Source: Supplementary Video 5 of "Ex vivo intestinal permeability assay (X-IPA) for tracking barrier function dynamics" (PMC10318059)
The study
The authors keep intact intestine pieces from 14-day-old C57BL/6 mice alive in a culture device, infuse green fluorescent 4 kDa FITC-dextran into the lumen, and image the medium outside the tissue to follow how much dye crosses the gut wall under different luminal treatments.

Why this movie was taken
It applies the assay to gut bacteria. Colons receive FITC-dextran in sterile medium (Ctrl, top row), with Bifidobacterium fragilis's label as printed, B. fragilis (Bacteroides; middle row), or with Bifidobacterium adolescentis (bottom row). Left column: FITC-dextran fluorescence (green) of one representative colon per condition, seen by a Dino-Lite fluorescence microscope. Middle column: the same views in pseudo-colour, showing fluorescence intensity of the medium; the tissue is segmented out and not measured. Right: a graph drawn as the movie runs, normalized mean fluorescence intensity (MFI) of the medium against time, two colons per condition (solid and dotted lines). Frames are 10 min apart; the printed clock runs from 10 to 240 min. No scale bar.

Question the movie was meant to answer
Does fluorescence in the medium outside the colon change over time, and does it differ between the three conditions?

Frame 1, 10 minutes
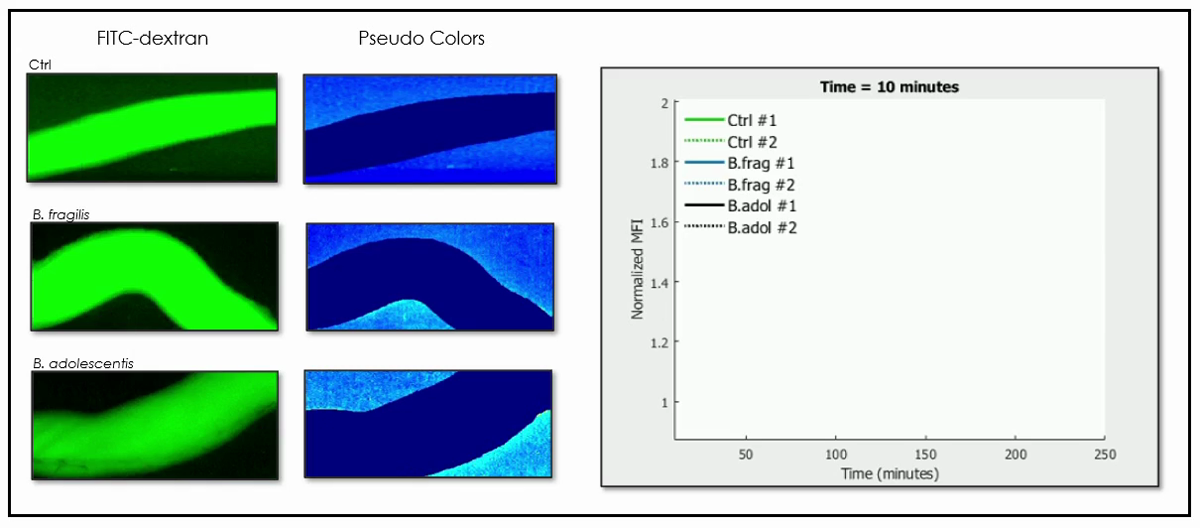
Each mouse colon here is a living tube whose inner lining, a single layer of epithelial cells, separates the luminal contents from the tissue beneath. Tight junctions seal the gaps between these cells, and mucus lies over them. In other work, 4 kDa dextran crosses intact epithelium mostly by slow leakage between cells, with some possible transcytosis, and faster where junctions loosen or cells are lost. Here it must also pass through the lamina propria, muscle and serosa to reach the medium, so its appearance there reports the whole wall, with the epithelium probably the main barrier. The experiment asks whether luminal Bacteroides fragilis or Bifidobacterium adolescentis changes that passage compared with sterile medium.

At 10 minutes all three lumens already carry FITC-dextran, and the medium is dark by comparison, so the walls are holding back most of the tracer. The B. adolescentis colon glows less evenly, perhaps from uneven filling, contents or wall thickness. The control and B. fragilis segments look saturated, so a small luminal loss would not show. The medium already differs between rows, but the raw and pseudo-colour views rank it differently, so scaling probably differs and these offsets do not rank permeability. The graph is still empty; each colon's change over time is the useful measure.

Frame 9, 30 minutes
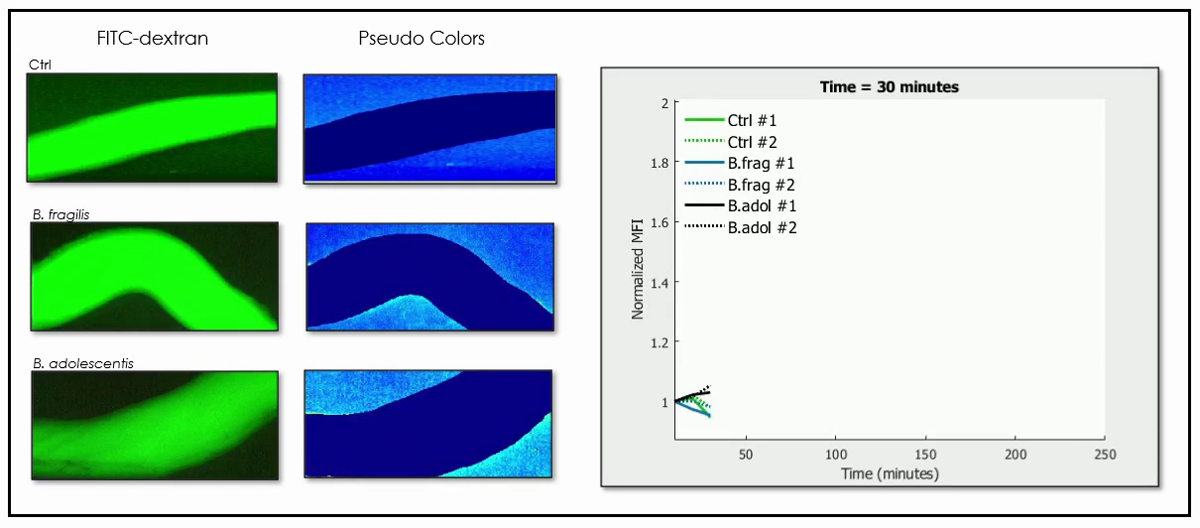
The walls still hold back most of the tracer, and a small difference between treatments is only starting to appear. Medium around both B. adolescentis colons rises to about 1.03-1.05 times its starting value, which fits slight net leakage. Both control and both B. fragilis colons end a little below 1, at roughly 0.95-0.98, the controls after staying near or just above baseline at 20 minutes.

A fall cannot mean the barrier tightened, since tighter junctions would slow entry without removing dye already outside. Dilution, mixing, bleaching or illumination drift are likelier, and changes this small could be drift in every group. The raw B. fragilis view even brightens outside the tissue while its trace falls, so display or exposure probably changed.

The B. adolescentis colon also shifts and its bend straightens, possibly through smooth-muscle activity or passive settling. That alters which medium is sampled, so a bacterial effect on junctions remains unproven.

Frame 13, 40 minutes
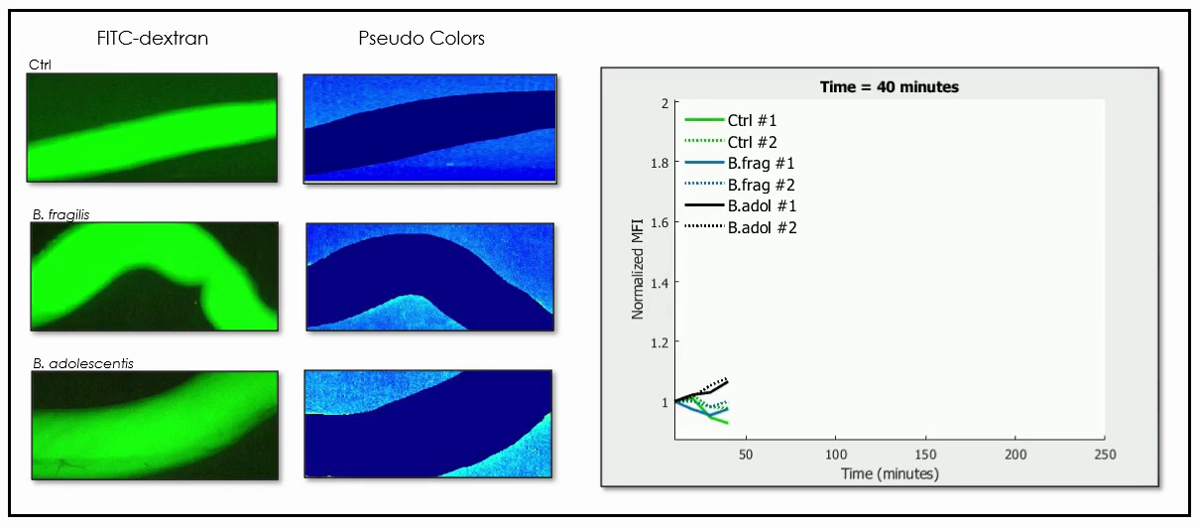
The B. fragilis colon changes shape sharply while its wall still holds the tracer. The segment shifts and a deep notch forms on the inner side of its bend, while the outer side stays smooth. A ring contraction of circular muscle would normally pinch both sides, so this is more likely a buckled fold, perhaps from muscle shortening or pressure within the tube. No dye plume appears at the fold, which argues against an obvious rupture. The control colon also shifts and straightens slightly.

The imaged B. adolescentis colon begins to glow more strongly along its core while the medium beside it stays as dark as before, so more dextran is probably reaching this part of the lumen or soaking into its wall.

Medium around both B. adolescentis colons continues up to about 1.07-1.08, strengthening the case for slow net leakage. Both B. fragilis traces recover slightly, to about 0.97-1.0, while control #1 slips to about 0.93 and control #2 stays near 0.98. These remain small changes that drift could produce. The pseudo-colour outlines still show the earlier shapes, so the moved tissue has not yet entered the sampled view.

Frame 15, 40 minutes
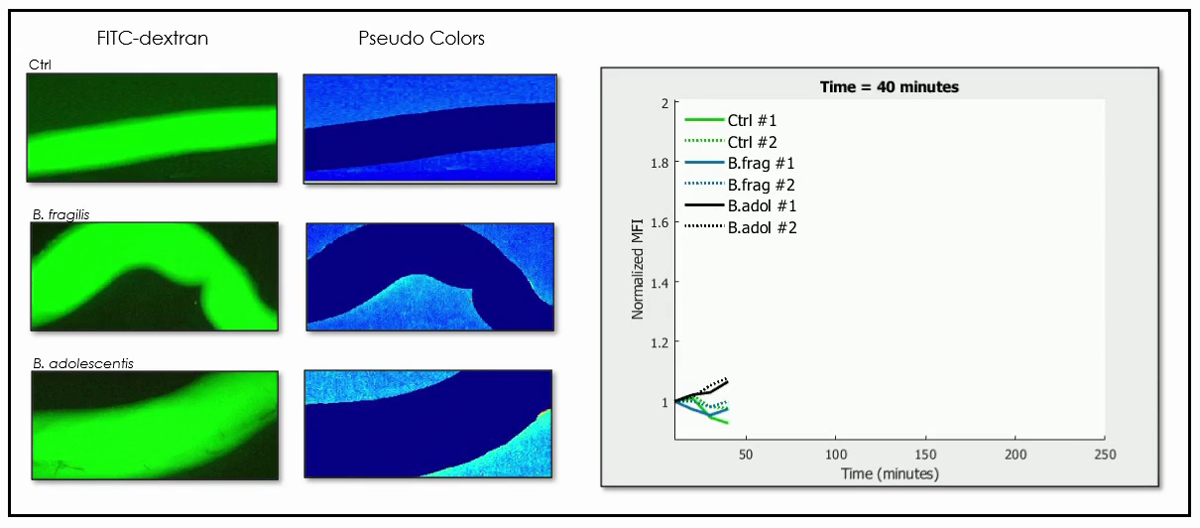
The imaged B. adolescentis colon brightens along most of its core while the medium beside it does not, so dextran is still filling this segment or entering its wall; a brighter display would have lifted both. With the clock and all six traces unchanged there is no new permeability measurement, and the colons continue to hold most of the tracer. The B. fragilis segment keeps its one-sided notch. The pseudo-colour outline now follows that notch and the straighter control segment, a little after the raw views, so movement does change which medium is sampled.

Medium enclosed by the B. fragilis bend reads brighter than medium outside it. Dextran leaving the wall could linger in this partly sheltered pocket, but glow from the saturated tissue on either side would look the same. Neither the fold nor the tiny bright edge at the B. adolescentis colon sends a plume outward, so neither indicates a local breach; the edge is probably unmasked tissue signal.

The control and B. adolescentis segments also shift slightly in the raw views, probably through weak muscle activity or passive settling.

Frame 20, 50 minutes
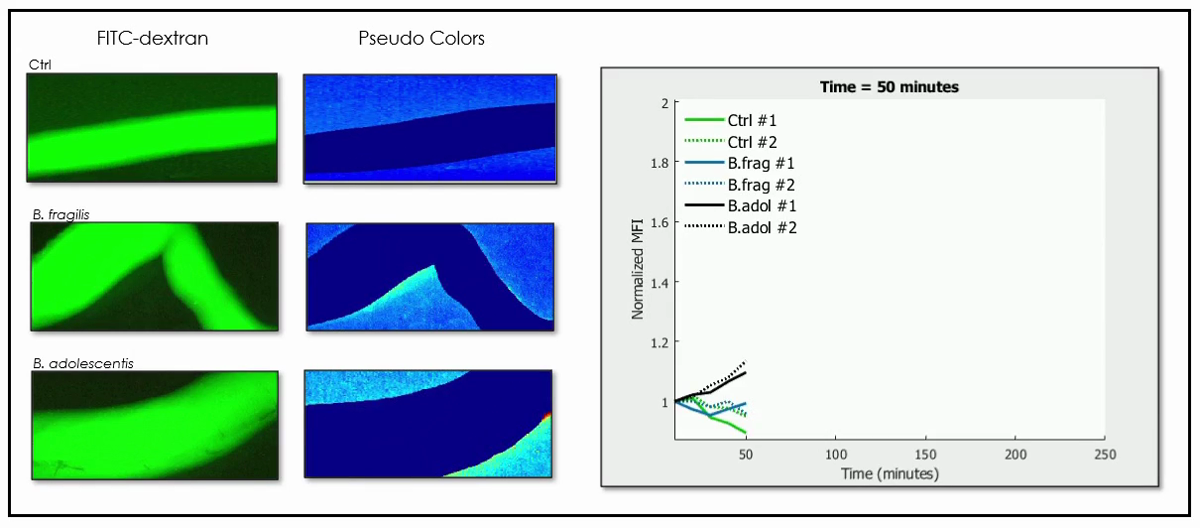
The B. adolescentis colons keep letting slightly more tracer out than the medium loses: both traces climb again, to about 1.10 and 1.13. Agreement between replicates over several readings makes random fluctuation less likely and fits slow leakage across the wall. Control #1 falls to about 0.90 and control #2 to about 0.95, so a drift shared by all recordings cannot explain the split, though separate drift in each still could. Whether the bacteria loosen junctions is untested here.

The B. fragilis colon folds further, its notch deepening into a sharp kink between two nearly straight limbs. The limb beyond it looks narrower, perhaps from muscle contraction or because the kink hinders filling. The brighter rim along the inner bend is probably tissue glow escaping the mask, as is the growing bright edge at the B. adolescentis colon; neither forms a plume. The B. fragilis replicates diverge (#1 near 0.99, #2 near 0.95), giving no consistent treatment effect.

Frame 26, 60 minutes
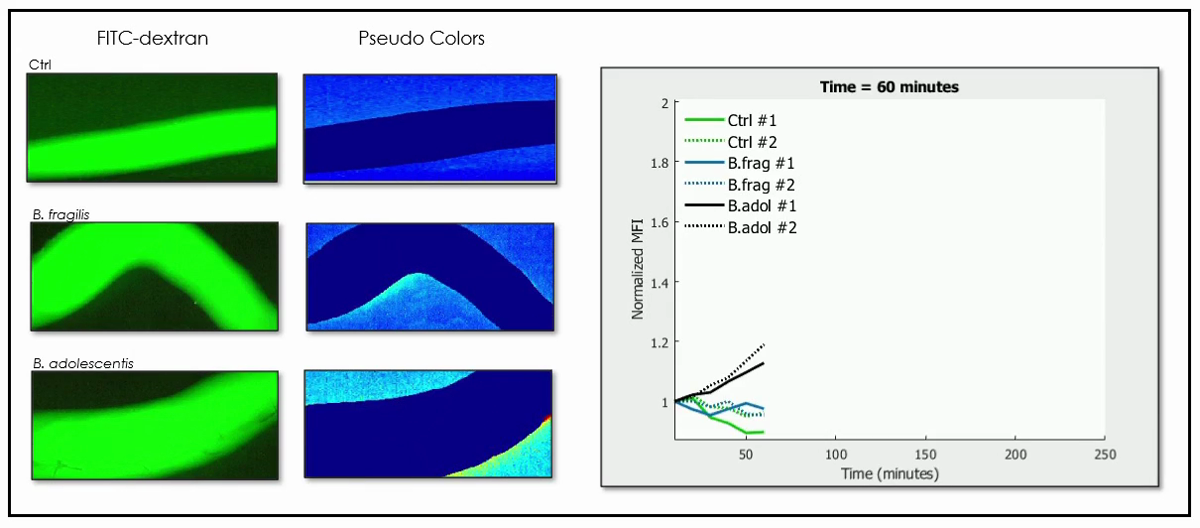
The B. fragilis colon releases its kink, so the fold was a reversible bend rather than lasting wall damage. Its two limbs reopen into a smooth arch, and the limb that had narrowed regains a width close to its neighbour's. Relaxing longitudinal muscle, or luminal fluid refilling the tube, could do this; passive shifting is also possible. No dye plume follows, so folding and unfolding did not visibly breach the wall. Both B. fragilis traces end near 0.95-0.98, which weakens the divergence I noted at 50 minutes.

The B. adolescentis colons keep gaining tracer outside, to about 1.13 and 1.19, widening the gap from the controls, which level off near 0.90 and 0.95. Steady gain in both replicates fits continuing passage across the wall, perhaps between epithelial cells, but the route and any junction change are not visible. The imaged colon now glows at the camera's limit along about nine-tenths of its core, up from about three-quarters at 50 minutes, so dye is still filling the segment or its wall while the medium is already being compared with its 10-minute value. The bright fringe along this colon lengthens, probably tissue glow at the mask edge, though dye just leaving the serosa could contribute.

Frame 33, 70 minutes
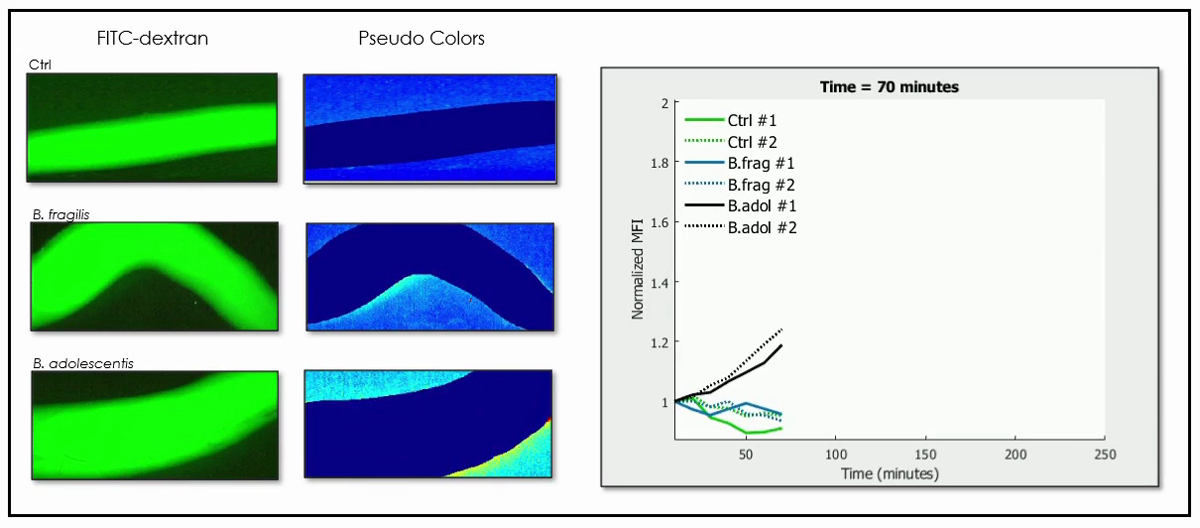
The B. adolescentis colons keep passing tracer outward, and the traces reach about 1.19 and 1.24. Colon #2 gains roughly 0.05 per reading, as it has since 40 minutes. This near-constant rate fits a lumen still rich in dextran feeding a steady leak. Colon #1 takes a larger step than before, about 0.06, but one step cannot show that its junctions are loosening further. No plume leaves the wall, so diffuse passage remains likelier than a tear.

Control #1 edges up to about 0.91 and control #2 stays near 0.95. Both B. fragilis traces slip to about 0.94-0.96, so B. fragilis shows no added leak over sterile medium.

The B. fragilis colon continues to relax from its kink: its far limb swings outward, opening the arch, and its inner margin becomes softer and dimmer. That margin probably holds less luminal dye or tilts out of focus, through muscle relaxation, refilling or passive settling.

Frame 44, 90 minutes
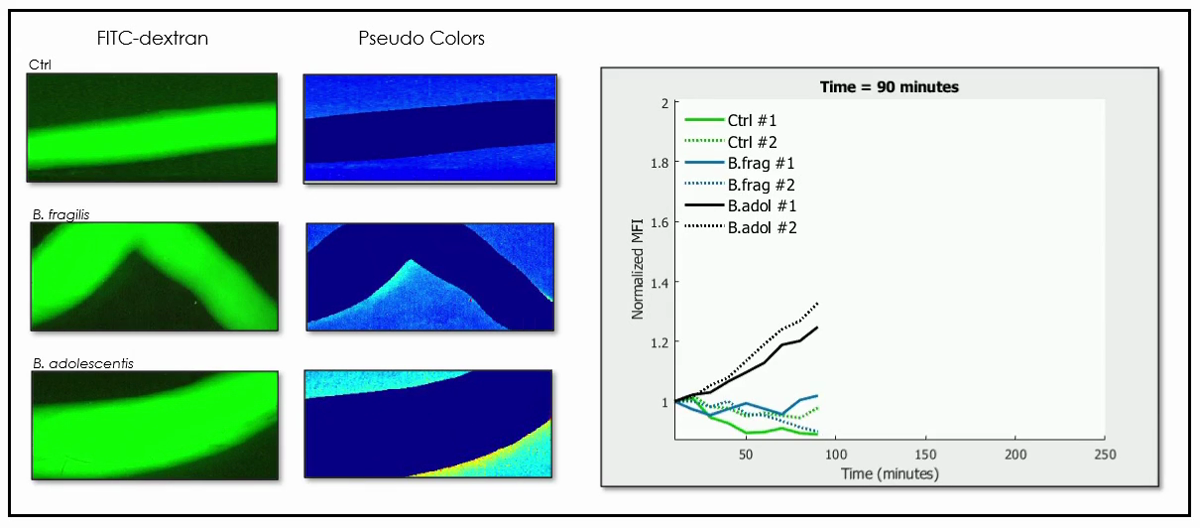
The B. adolescentis colons keep passing tracer outward, reaching about 1.25 and 1.33. Both advance little at 80 minutes and more at 90, so the near-constant rate I described was too neat; the shared unevenness could be measurement noise. The medium away from the tissue also brightens in pseudo-colour, supporting diffuse leakage, although the thickening fringe at the mask edge probably adds some tissue glow to the rise.

The B. fragilis colon holds its arch at 80 minutes, then kinks again by 90 at the same bend, its far limb narrowing. Repeated folding and release makes recurring muscle contraction more likely than passive settling, perhaps buckling a weak point, and again no plume follows. B. fragilis #1 climbs to about 1.02, mostly before this kink, while #2 falls to about 0.90. The controls also differ, near 0.89 and 0.98, so B. fragilis still shows no consistent barrier effect.

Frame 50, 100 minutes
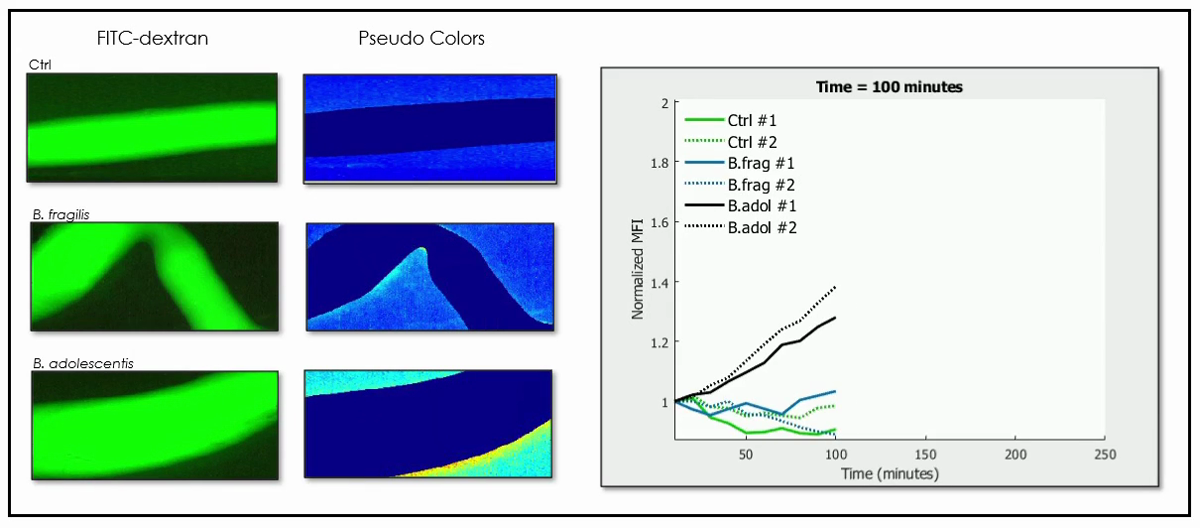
The B. fragilis colon bends sharply again as its far limb swings inward and folds more steeply. The bend rides up until its outer side leaves the view, so the neck remains only as a dim strip whose true width cannot be judged. Its dimming, while the limb just beyond stays bright and rounded, suggests that dye-filled fluid has been displaced from the neck. Circular-muscle contraction could do this, as could a kink flattening the tube or tilting it out of focus; my earlier preference for a simple fold over ring contraction is therefore less secure. No plume leaves the neck, and B. fragilis #1 rises only to about 1.03 while #2 slips to about 0.89, so the deformation brings no clear leak.

The B. adolescentis colons continue passing tracer outward, to about 1.28 and 1.38, while their shape barely changes. Gross movement therefore does not explain this latest rise, which fits continued diffuse leakage from a dye-rich lumen. The controls gain slightly, to about 0.91 and 0.98, within their earlier scatter.

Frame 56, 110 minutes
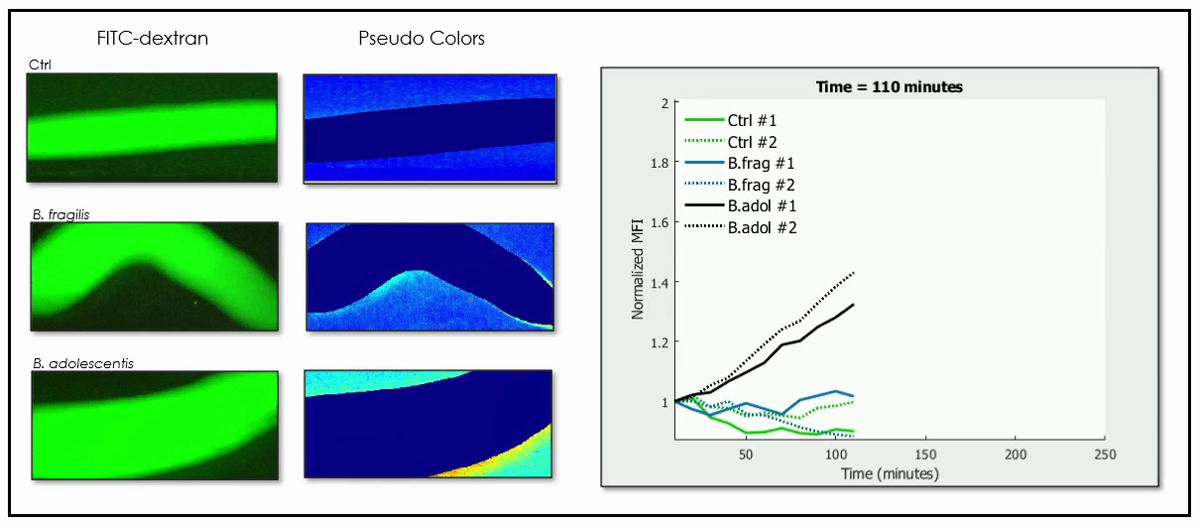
The B. fragilis colon releases its bend a second time, and its dim neck opens into a broad, smooth arch. Dye signal returns across the neck, so the displacement was reversible and left no visible lasting obstruction. Muscle relaxation with luminal refilling probably explains this, though unbending alone could reopen a flattened tube. A second bend-and-release supports living muscle activity. In other work, motor complexes in isolated mouse colon recur roughly every two minutes (PMC9856182), so readings 10 minutes apart may miss whole cycles, and the apparent slow rhythm may not be real. The far limb's end dims, perhaps from less dye or tilting out of focus. No plume follows, and B. fragilis #1 and #2 dip to about 1.02 and 0.88.

The B. adolescentis colons keep passing tracer outward, to about 1.32 and 1.43, consistent with sustained diffuse leakage. The fringe beside the imaged colon broadens and brightens, so tissue glow or dye near the serosa may inflate that colon's trace. Controls stay near 0.90 and 1.00.

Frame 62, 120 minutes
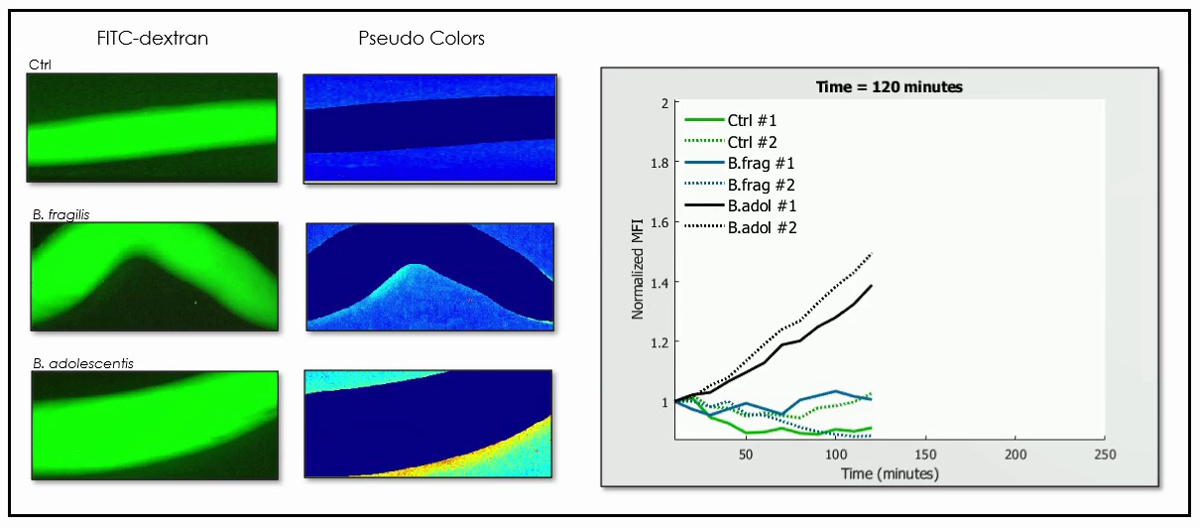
The B. adolescentis colons keep passing tracer outward, reaching about 1.39 and 1.50, with no sign that the gradient driving the leak is running down. The imaged segment also narrows by just under a tenth: its outer-bend margin draws inward while the opposite margin shifts the same way by about half as much, so part of the change is the whole tube moving. Mild circular-muscle tone or a small loss of luminal volume could explain the narrowing, as could rolling of the tube. The retreat exposes medium right beside the wall, and the bright fringe now runs along more of that margin. Part of this step may therefore come from tissue glow or dye near the serosa entering the measurement, though no plume appears.

The B. fragilis colon begins bending a third time, its arch sharpening to a peak and its far limb dimming along the inner side. This fits recurring muscle activity, again without a visible breach.

Control #2 rises to about 1.03, above B. fragilis #1 near 1.01, while control #1 and B. fragilis #2 stay near 0.91 and 0.88. The groups overlap, so B. fragilis still shows no added leak.

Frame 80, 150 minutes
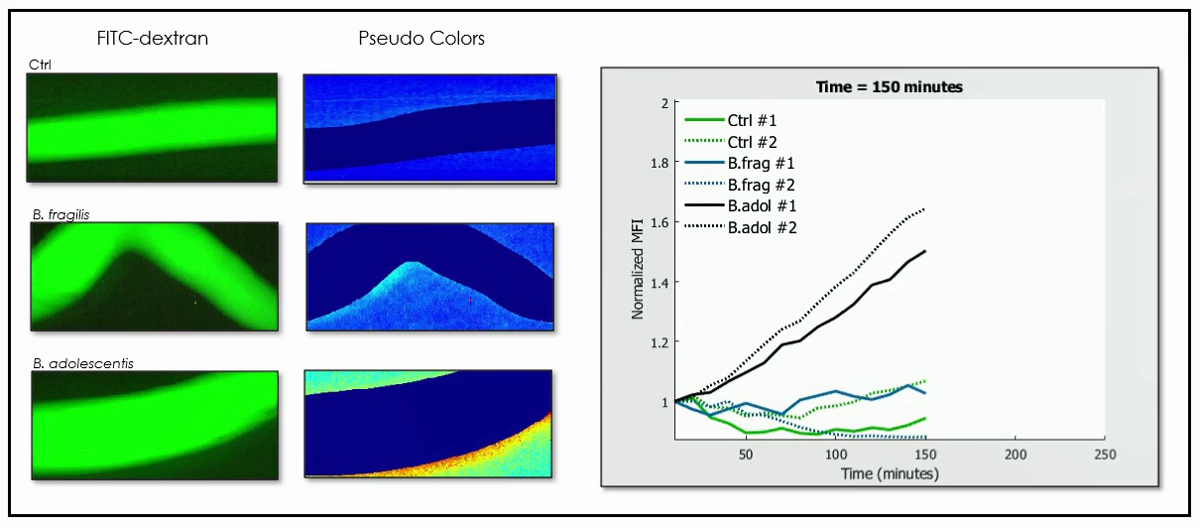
The B. adolescentis colons keep passing tracer outward, reaching about 1.50 and 1.65. Colon #2's gains shrink from roughly 0.06 to 0.03 per reading, while colon #1's stay uneven. One smaller step may be noise, so it does not yet show a falling gradient or a recovering barrier. Medium beyond the margin also brightens in pseudo-colour on both sides of the tube, which supports spread into the bath, although the intensifying fringe probably still adds tissue glow.

The B. fragilis colon holds its third bend and sharpens it slowly, its far limb narrowing slightly by 150 minutes. The neck stays open, so muscle shortening may be bending the tube without closing it. No plume emerges, and #1 rises to about 1.05 before slipping to 1.03 while #2 stays near 0.88.

Both controls rise, to about 0.94 and 1.07. Slow baseline leakage or drift could explain this. The imaged control's outline takes on a shallow S-bend that its raw view does not yet show. The two views refresh separately, so the sterile colon has probably just moved as well.

